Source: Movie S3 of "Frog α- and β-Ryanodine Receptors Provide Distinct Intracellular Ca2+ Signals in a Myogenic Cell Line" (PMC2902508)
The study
The authors use virus to put frog ryanodine receptors (RyRs, calcium release channels of the sarcoplasmic reticulum), α-RyR, β-RyR or both, into 1B5 myotubes, a mouse-derived muscle cell line that has no RyR of its own. They then image calcium inside the cells during stimulation with caffeine, which promotes RyR opening, or with high potassium, which depolarises the membrane.

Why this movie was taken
It is part of the description of calcium signals in space and time for each isoform. Here differentiated myotubes, infected about 24 h earlier with virus carrying frog β-RyR, are stimulated with 10 mM caffeine. Cells are loaded with the dye fluo-4 (greyscale, brighter when calcium rises). Calcium was left out of the bath before and during stimulation. Single panel, wide-field CCD imaging, 10x objective, room temperature. Images 900 ms apart; the movie plays 5 times faster than real time. No clock, scale bar or mark of caffeine addition is visible in the frames supplied; the moment of addition is not stated. Not every cell necessarily expresses the receptor.

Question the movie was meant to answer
How does calcium change over time and across individual myotubes expressing β-RyR when caffeine is applied?

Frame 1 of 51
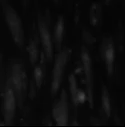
These elongated cells are 1B5 myotubes, muscle cells with a sarcoplasmic reticulum (SR) but no ryanodine receptor of their own. Infection about a day earlier gave at least some of them frog β-RyR, the counterpart of mammalian RyR3. In normal muscle, SERCA pumps load the SR with calcium, and RyRs release it to drive contraction. Caffeine bypasses the voltage sensor: it makes RyRs far more sensitive to calcium, so even resting levels can open them, and released calcium can recruit neighbouring channels. With no calcium in the bath, a large rise should come mainly from the SR, and cells lacking the receptor should stay quiet.

The myotubes now appear to be at rest: fluo-4 is so dim throughout the spindle-shaped, roughly aligned cells that they show clearly only after brightening, as expected if SERCA and surface extrusion hold cytosolic calcium low and the β-RyRs are mostly closed. Brightness differs between cells, but fluo-4 is not ratiometric, so thickness and dye loading could explain this as well as calcium. The compact, brightest cell beside a slender myotube is probably rounded, perhaps unhealthy or undifferentiated. One frame cannot show which cells express β-RyR; their responses to caffeine should help reveal that.

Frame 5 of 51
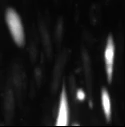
Several myotubes have just emptied stored calcium into their cytosol, most likely because caffeine has reached them and opened their β-RyRs. Fluo-4 stays at its resting level for four frames, then jumps within one 900 ms interval along most of several separate cells, though in the largest myotube only the middle, a large oval, has lit and its tips are still dim. Such abruptness fits regenerative release, with calcium from the first open channels recruiting others. In most of these cells any wave was too fast to resolve, and clipped brightness hides relative peak sizes. Their near-synchrony despite the quiet cells between them suits a shared stimulus better than cell-to-cell spread.

Most neighbours remain dim, perhaps because they lack β-RyR, hold little SR calcium or respond later. At one end of the slender myotube, a small patch brightens alone: either release beginning locally or a separate small cell. The rounded cell also responds strongly, so my suggestion that it was unhealthy or undifferentiated is weaker; it probably has a loaded store and functional receptors.

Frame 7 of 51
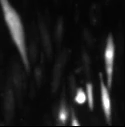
Calcium release is now travelling along myotubes as waves. The clearest case is the slender myotube: the patch at its end lengthens over both 900 ms intervals behind a fairly sharp front, while the cell ahead stays dim. This supports local release starting there, with calcium diffusing to neighbouring caffeine-sensitised β-RyRs. Caffeine arriving progressively along the cell could also contribute. In the largest myotube, release spreads from the middle toward both tips. At the field's edge, the tip of a second, small myotube also fills beside the tapered one that the edge cuts off.

Recovery has already begun elsewhere. The tapered edge-cut myotube stays bright, then dims within one interval except for a compact spot. SERCA reuptake and surface extrusion probably outpace release as the store empties or channels close, although contraction or dye loss could contribute. The spot may be a nucleus clearing calcium slowly, or simply thicker cytoplasm. Many neighbours remain quiet, so responses differ in both occurrence and timing.

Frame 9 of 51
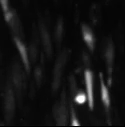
Release is now switching off as it switched on: locally, then by spreading along the cell. In the largest myotube, fluo-4 signal falls first in a small patch at one flank, and 900 ms later the whole mid-region is dim while both ends stay bright. Two other myotubes clear progressively toward one tip, in opposite directions, which argues against a single change in the bath. Where calcium falls, β-RyRs may lose the calcium feedback keeping neighbours open, letting SERCA win; local store depletion could do the same.

The slender myotube's release front advances about equally in each interval, which favours regenerative relay over simple diffusion, which should slow. A previously quiet cell beyond it also ignites, then brightens toward its near tip; the dim gap suggests independent release, though both could belong to one myotube.

The edge-cut myotube's bright spot disappears within one interval, weakening my slow-nuclear-clearance idea. The rounded cell stays saturated, so its body recovers later.

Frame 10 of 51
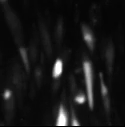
Two myotubes that stayed quiet while their neighbours fired now release calcium, so their earlier silence was delay rather than lack of functional release channels. Both light up only locally: one in a saturated mid-length oval, the other in a compact spot near one end. The mid-length start, away from active cells, suggests that a patch of β-RyRs crossed its own threshold; receptor density, SR load or caffeine arrival could set the delay. A third, the edge-cut tapered myotube, fires for the second time, about 4.5 s after its first release began and only two frames after returning near rest. Its SR was therefore not emptied, or SERCA had already recaptured enough calcium for its β-RyRs to fire again without calcium in the bath.

The slender myotube's release front advances again, while calcium stays raised behind it, so release there, or slow removal, outlasts the wave's passage. Elsewhere recovery keeps moving along cells: the largest myotube's remaining signal retreats toward one tip, and the tapered cell beside the slender one clears from one end. These opposite behaviours in shared bath point to local SR and receptor state. The rounded cell is also dimming, so its release is finally losing to SERCA and surface extrusion.

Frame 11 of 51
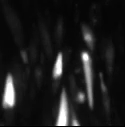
Local release has now grown into waves in the cells that fired late. In one, the compact spot becomes a long, saturated region within 900 ms, spreading both ways but farther toward the tapered end, so one β-RyR cluster probably ignited its neighbours. The mid-length oval extends mainly toward one tip while its other edge barely moves; that edge may be the cell's end, or SR with fewer receptors or less calcium. The edge-cut myotube's second release runs inward from the field's edge to its tapered tip. These larger advances exceed the slender myotube's, suggesting that relay speed varies with receptor density, SR load or caffeine exposure.

The slender myotube's newly invaded end is its brightest part, perhaps because fresh release builds up against the cell's end. The rounded cell keeps dimming, and the largest myotube's remnant shrinks from both sides, consistent with continued calcium removal.

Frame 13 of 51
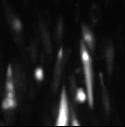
The rounded cell is now releasing calcium a second time: fluo-4 had been fading, but it jumps back to saturation within 900 ms and holds. Like the edge-cut myotube, its SR was therefore probably not emptied, or SERCA had recaptured enough calcium for caffeine-sensitised β-RyRs to fire again without calcium in the bath. The largest myotube is starting again too: a weak patch appears at its mid-length, about 7 s after its first release began and soon after its last remnant cleared.

The late waves look like travelling pulses. In the central myotube, calcium still advances into the tapered tip while a sharp edge of recovery follows from the opposite end, leaving only that tip raised. The leftmost myotube also fills to its tip, then dims along its whole length in one interval. The beads it keeps may be thicker, perinuclear cytoplasm.

The slender myotube's wave passes its brightest patch and enters a thin extension, then stalls, so that patch was not the cell's end as I suggested. A compact site ignites for the first time but barely spreads.

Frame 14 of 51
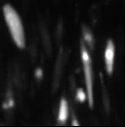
The weak release site in the largest myotube has now crossed the threshold for regenerative release: within 900 ms, calcium spreads both ways from that mid-length patch through most of the cell, leaving the tips. Its β-RyRs relay calcium-induced release much faster than those in the slender myotube, whose front no longer advances. Its first release also began in the mid-region, so this part of the cell may be a favoured trigger zone, though fluo-4 brightness cannot reveal how much calcium each release delivered.

The myotube at the far side of the field also fires again in the same interval, about 8 s after its first release. Its middle saturates as it did then, which may mark the initiation site or thicker cytoplasm. Two cells refiring together after about the same pause is suggestive, but others keep different timing. The compact site fades without spreading, so it was either a failed wave or a small cell.

Removal is winning elsewhere. The central myotube's last bright tip clears, completing its pulse, and the edge-cut myotube's signal shrinks from both ends. The slender myotube and the rounded cell stay raised, so sustained release or slow clearance there contrasts with these brief pulses.

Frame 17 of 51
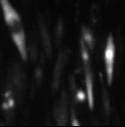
The rounded cell is now cycling between release and recovery: fluo-4 fades over two intervals, nearly to resting level, then jumps back within 900 ms for a third release. In calcium-free bath, SERCA probably recaptures enough calcium between releases to bring β-RyRs back to threshold.

The largest myotube's second wave runs on to the tapered tips. Its mid-body now clears first, close to where release began, as it did after the first release and as if the earliest site shuts off or depletes first. The far myotube also extends release toward both tips, favouring a central start, but its middle stays saturated.

The slender myotube does the reverse, dimming in the region invaded late while the end where release began stays raised, so recovery need not follow firing order; local SERCA activity or continued release may decide it. The edge-cut myotube has cleared almost completely. In the leftmost myotube another bead brightens, suggesting small local releases rather than merely thick cytoplasm.

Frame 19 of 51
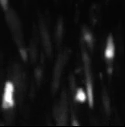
The leftmost myotube has started a second regenerative release. One of the beads it kept after its first pulse flares and lengthens within 900 ms, then becomes a saturated stretch whose front advances toward one tip, while the opposite edge barely moves. This supports reading the beads as local release sites: one probably recruited neighbouring β-RyRs once SERCA had partly refilled the SR. Five cells have now fired more than once, so repeat release is the usual behaviour here. The rounded cell's third release now fills a pointed flank as well.

In the largest myotube, recovery travels both ways from mid-body, roughly retracing the release, until only the two tips stay raised. That fits each region releasing for a similar time before closure or depletion. The far myotube breaks this pattern: one arm clears up to its middle within one interval, while the presumed initiation site and the other arm stay high, so local store or channel state matters too. The slender myotube keeps clearing toward the end that fired first.

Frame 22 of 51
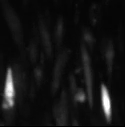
The spindle-shaped myotube beyond the slender one is now firing again, about 14 s after it joined the first responses. It stays near rest at first, then a patch of calcium appears in its mid-body and spreads toward both tips within the next 900 ms, as expected if one β-RyR cluster crosses threshold and recruits its neighbours. It fired together with the far and edge-cut myotubes the first time but alone now, so a shared caffeine stimulus starts release while each cell's own state sets when it repeats.

The leftmost myotube's second wave slows as it fills the narrowing tip, probably because it is running out of cell. Patchy recovery then begins at the opposite end, so this release is also a travelling pulse. The rounded cell holds its third release, fades slightly, then drops abruptly, perhaps as feedback between open channels collapses and SERCA wins.

The far myotube's middle fades largely in place, and the largest myotube's tips clear too. The slender myotube's bright signal also ends, but its whole body stays clearly above its starting level, so a low release may continue there or removal is slow.

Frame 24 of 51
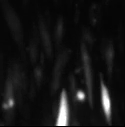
Repeated release continues: the rounded cell fires a fourth time, jumping from near rest to bright fluo-4 within 900 ms, about 6 s after its third release began. The pause was longer than the one before it, and so far only the compact body responds, not the pointed flank.

The edge-cut tapered myotube fires a third time. Calcium enters from the edge side, then reaches its pointed tip in the next interval, the same route as its second release and as expected for a relay between β-RyRs. Its initiation site may lie out of view. This pause was about 12 s, against 4.5 s before, so its SR may refill more slowly or less completely as calcium is lost to the calcium-free bath.

The leftmost myotube completes its second pulse: a dim gap opens near where release began, then the remaining signal toward the tip collapses. Two beads persist, so release may continue there, or clearance is slow. The spindle-shaped myotube extends release into a thin tip, then barely advances, while its saturated middle shows no recovery yet.

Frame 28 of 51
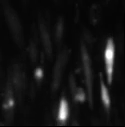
The far myotube now fires a third regenerative release, about 11 s after its second. A faint mid-body spot comes first; within 900 ms calcium spreads both ways from it, and one interval later extends toward the tapered tips. The origin matches the saturated middle of its earlier releases, supporting that region as a β-RyR initiation site rather than merely thick cytoplasm. SERCA has probably refilled the SR enough for this sensitive site to reach threshold again.

The rounded cell's fourth release reaches its flank one interval late, then collapses in body and flank together, so that region responds after the body rather than failing. The compact site that did not spread before also flares and fades without propagating, consistent with a small cell or an isolated release zone.

The edge-cut myotube clears from both ends, so its last-invaded tip does not recover last; a thin tip may remove calcium faster. The spindle-shaped cell fades gradually, suggesting waning release, while the leftmost beads persist.

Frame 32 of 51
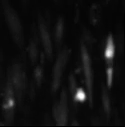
The rounded cell fires a fifth time, about 5 s after its fourth release began. Fluo-4 falls, then jumps back in the compact body within 900 ms and spreads into the flank over the next two intervals. The body thus holds the trigger zone again, and this pause is no longer than the last. Any slowing of refilling is therefore not shared by every cell: here SERCA still recycles enough calcium for β-RyRs to fire at a steady pace without external calcium.

The far myotube's third wave fills its tips one interval later. Calcium then stays high for about 2 s before a gap opens abruptly beside the initiation site, leaving both arms raised. Release probably collapsed in that segment first, while the initiation site stays active longer, perhaps through denser receptors or a fuller store.

Elsewhere removal wins. The spindle-shaped myotube's gradual fade ends quickly, one patch outlasting the rest, and the edge-cut myotube and compact site return near rest.

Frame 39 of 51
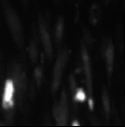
Calcium keeps cycling more than 30 s after the first releases. The leftmost myotube fires a third time: a saturated patch appears just beside its persistent beads and, 900 ms later, has run well toward one tip while its other edge barely moves. The brightest bead changes little, so I should soften my reading of beads as triggers; they may only mark a leaky or slowly cleared region next to the sensitive β-RyRs. This pause is about 18 s, against 7 s last time, perhaps because SERCA refills the SR more slowly.

The rounded cell falls near rest, then fires a sixth time at much its usual interval, so each cell keeps its own rhythm. Beside it, a patch ignites at the slender myotube's tip, the end that also fired first before. The rest of that cell, slightly above its starting level since the first release, drops toward rest at about the same moment, so a low leak may have ended as the new wave began; image coding may sharpen that timing. The small myotube at the field's edge, next to the larger edge-cut one, also fires again. The rounded cell's earlier releases had no consistent followers, so coupling is doubtful.

The far myotube's arms and initiation site collapse together within two intervals, so that site did not long outlast its neighbours.

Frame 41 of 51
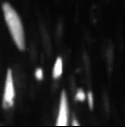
Repeated release is spreading to cells that had fallen quiet: within one 900 ms interval, four begin again. The largest myotube starts with a faint mid-body patch, then fills most of its length, much as it did about 24 s earlier, so its β-RyRs again relay release quickly from a local trigger. The central myotube reignites at mid-length and extends mainly toward one tip, also resembling its first response. These repeats suggest that SERCA refilled the SR while receptor and SR layout kept the routes similar. The edge-cut myotube's fourth release enters from the field's edge and reaches its tapered tip, about 15 s after its third, so its pauses keep lengthening. The compact site flares again without spreading.

Such clustered firing could reflect chance or a shared bath change, since these cells had rested for different times. The slender myotube's patch grows from the same end as before but at less than half the earlier speed, perhaps because its SR is less full or its receptors less ready. The small edge myotube fills toward its tip, the leftmost wave fills its tapering end, and the rounded cell only begins to fade.

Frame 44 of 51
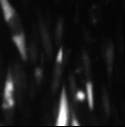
Calcium release is now ending along much the same routes as in the earlier responses. The largest myotube's wave runs on to both tips before a small mid-body gap opens and widens within 900 ms, leaving the two ends raised. The central myotube repeats its pulse too: calcium reaches the tapered tip while a sharp recovery edge follows from the opposite end, but more slowly, since that tip is still bright 3.6 s after ignition when the first time it had nearly cleared. Such reproducible routes suggest that each region releases for a limited time before its β-RyRs close or its SR runs low, letting SERCA win, so recovery retraces release.

The leftmost myotube departs from its last pulse: its tip now fades first, leaving a beaded body, so recovery order is not fixed by cell layout alone. The rounded cell dims for two frames, then its body fires a seventh time. Beside it, the slender myotube's front still creeps forward and nothing behind it has cleared, indicating slow relay with prolonged release. The compact site again fades without spreading.

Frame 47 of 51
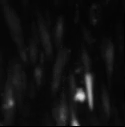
Removal now dominates in most cells, while slow release persists in a few. The largest myotube's recovery spreads from its mid-body gap toward both tips until the whole cell is near rest, retracing its release as before. The central myotube's tip also clears, completing its second pulse. The edge-cut myotube shrinks from both ends to a mid-body oval, then falls close to rest within 900 ms, as it did after its second and third releases. Once β-RyRs stop sustaining one another, SERCA and surface extrusion probably clear a remaining segment quickly. The leftmost body collapses in one interval, and even its long-lived beads begin to fade.

The rounded cell's seventh release reaches its flank within 900 ms, then the body begins to dim. Beside it, the slender myotube's front advances by similar steps each interval, favouring relay over simple diffusion, at less than half the speed of its first wave. Calcium stays raised behind the front but declines slightly along the cell, so release there is probably waning without a distinct shut-off. The small edge myotube also remains raised.

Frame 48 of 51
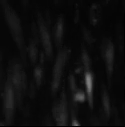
Calcium now falls together in every region that had stayed raised, which points to a shared cause, most likely caffeine being washed away and leaving β-RyRs less sensitive to calcium. No bath change is marked, so this is inference. In the slender myotube, fluo-4 falls within 900 ms along roughly the half nearest the tip that fired first, while the region invaded later stays raised and its front stops advancing. Loss of caffeine would stop a wave that depends on sensitised receptors, and the earliest-firing SR, perhaps already low, may fail first. The first response cleared in the opposite order. The sharpness of the boundary may be exaggerated by compression.

The leftmost myotube's brightest bead drops to its starting level after persisting about 30 s. This argues against thick cytoplasm alone and suggests a caffeine-dependent local leak that has now ended. The rounded cell's seventh release falls steeply in the body and almost disappears from the flank, as in earlier cycles, and the small edge myotube halves. In the same study's α-RyR caffeine movie, the myotubes also fall together, about 45 s after they rose; here it is about 39 s after the first releases.

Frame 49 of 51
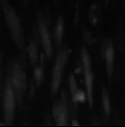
The slender myotube's second release has now shut off almost completely: the segment that was still bright falls to little above its neighbours' level within 900 ms, with a slightly raised patch left at mid-body. Its front had already stopped, and a dim stretch of the same cell, invaded the first time, still lies ahead, so this wave died before covering its former length. Recently invaded regions stayed high for less time than the tip where release began, which argues against a fixed release time at each site. Removal of caffeine would end both together; failure of the depleted older half, costing the rest its calcium feedback, could do so too. SERCA and surface extrusion then quickly win.

The rounded cell fades only slightly further and is near its own starting level, its remaining signal concentrated on the side facing the slender myotube. The small edge myotube's patch also fades close to rest. No new release appears in any cell, the first such quiet with nearly all cells at rest together since the responses began. That suits caffeine washout better than a chance pause for SR refilling, though the movie alone cannot settle it.

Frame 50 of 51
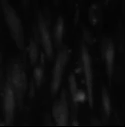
The myotubes are now at rest together, with calcium removal finishing and no new release visible. The slightly raised patch in the slender myotube's mid-body fades into the even, low signal along the rest of the cell. The small, final loss probably reflects SERCA and surface extrusion clearing the calcium left after β-RyR release had collapsed. The small edge myotube's last signal also goes.

The rounded cell barely changes and sits close to where it began; it was the brightest cell before any release, so its brightness now need not mean raised calcium. About 5 s after its seventh release began, it is near the point where earlier cycles fired again, but no jump has come. One missed frame is within its earlier variation, so this alone cannot show that its cycling has stopped. Field-wide fluo-4 is back at its starting level, and the leftmost beads, which outlasted two earlier pulses, have not returned. Together these are best explained by caffeine having left the bath, with β-RyRs mostly closed and SERCA free to refill the SR. Without a mark of washout or a later challenge, spent stores remain possible.

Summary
In these 1B5 myotubes, β-RyRs release calcium from the SR, and SERCA and surface extrusion probably clear it. Caffeine makes RyRs more sensitive to calcium (PMC6123685), so released calcium can recruit neighbouring channels. The cells rest until about 3.6 s, when seven show a rise within one 900 ms interval. Four more join between about 6 and 10 s, and release often starts at a local site and spreads as a wave. Most brief pulses clear within a few seconds, often with a moving recovery edge, whereas the slender myotube relays calcium slowly and stays raised behind its front.

Ten of the eleven responding cells fire again. The rounded cell fires seven times, about every 6 s; the edge-cut myotube four; the largest, far, leftmost and compact cells three each. In several, pauses lengthen, as in the edge-cut myotube: 4.5, then 12, then 15 s. Seven cells restart between 33 and 35 s. At about 41–43 s everything still raised, even beads that had persisted for 30 s, falls together, and fluo-4 returns to its starting level. Caffeine washout is the likeliest cause. Refilling by SERCA is inferred, since SR calcium was not measured.

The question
Calcium rises as repeated, cell-specific releases rather than one sustained, synchronised increase. Cells differ in delay, wave speed, duration and repetition. Frames 5–12 show the first releases, frames 10–46 repeats in individual cells, and frames 47–50 the shared return to rest. The same study's α-RyR caffeine movie contrasts: its myotubes rise together, hold a plateau for about 45 s and fall together.

The movie answers the descriptive question clearly but the cause only partly. Caffeine's arrival and removal are unmarked, and no untreated or uninfected cells are identified, so attributing release to caffeine acting on β-RyR rests on the experimental design and on the common start and end. Saturated, non-ratiometric fluo-4 prevents amplitude comparison, and 900 ms sampling misses the fastest waves. Cells that stayed dim may lack receptor.

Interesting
1. Trigger sites and routes repeat. The central myotube's two pulses (frames 10–14 and 40–46) follow the same path, and the slender myotube starts twice from the same end. Dense β-RyR clusters or fuller SR may set these sites. I am confident of the repetition, less of the cause. Stain receptors after imaging and map them against initiation sites.

2. Each cell keeps its own rhythm, and many slow down. The rounded cell holds about 6 s, but the largest myotube's pauses are 7 then 24 s and the leftmost's 7 then 18 s. Calcium lost to the calcium-free bath would slow refilling, though the steady rounded cell and the compact site (about 13 s twice) do not fit simply. Confidence is moderate, because most cells give only one or two intervals. Repeat with calcium in the bath and an SR calcium sensor.

3. The slender myotube's second wave travels at less than half the speed of its first, about 3 against 7 pixels per frame, and stops partway. A less filled store or refractory β-RyRs could slow it. Its stop, and the reversed recovery order, coincide with the shared fall, so caffeine removal may have cut it short. The slowing is clear, the mechanism a guess. Image SR and cytosolic calcium together at higher speed, with washout marked, varying the rest between releases.

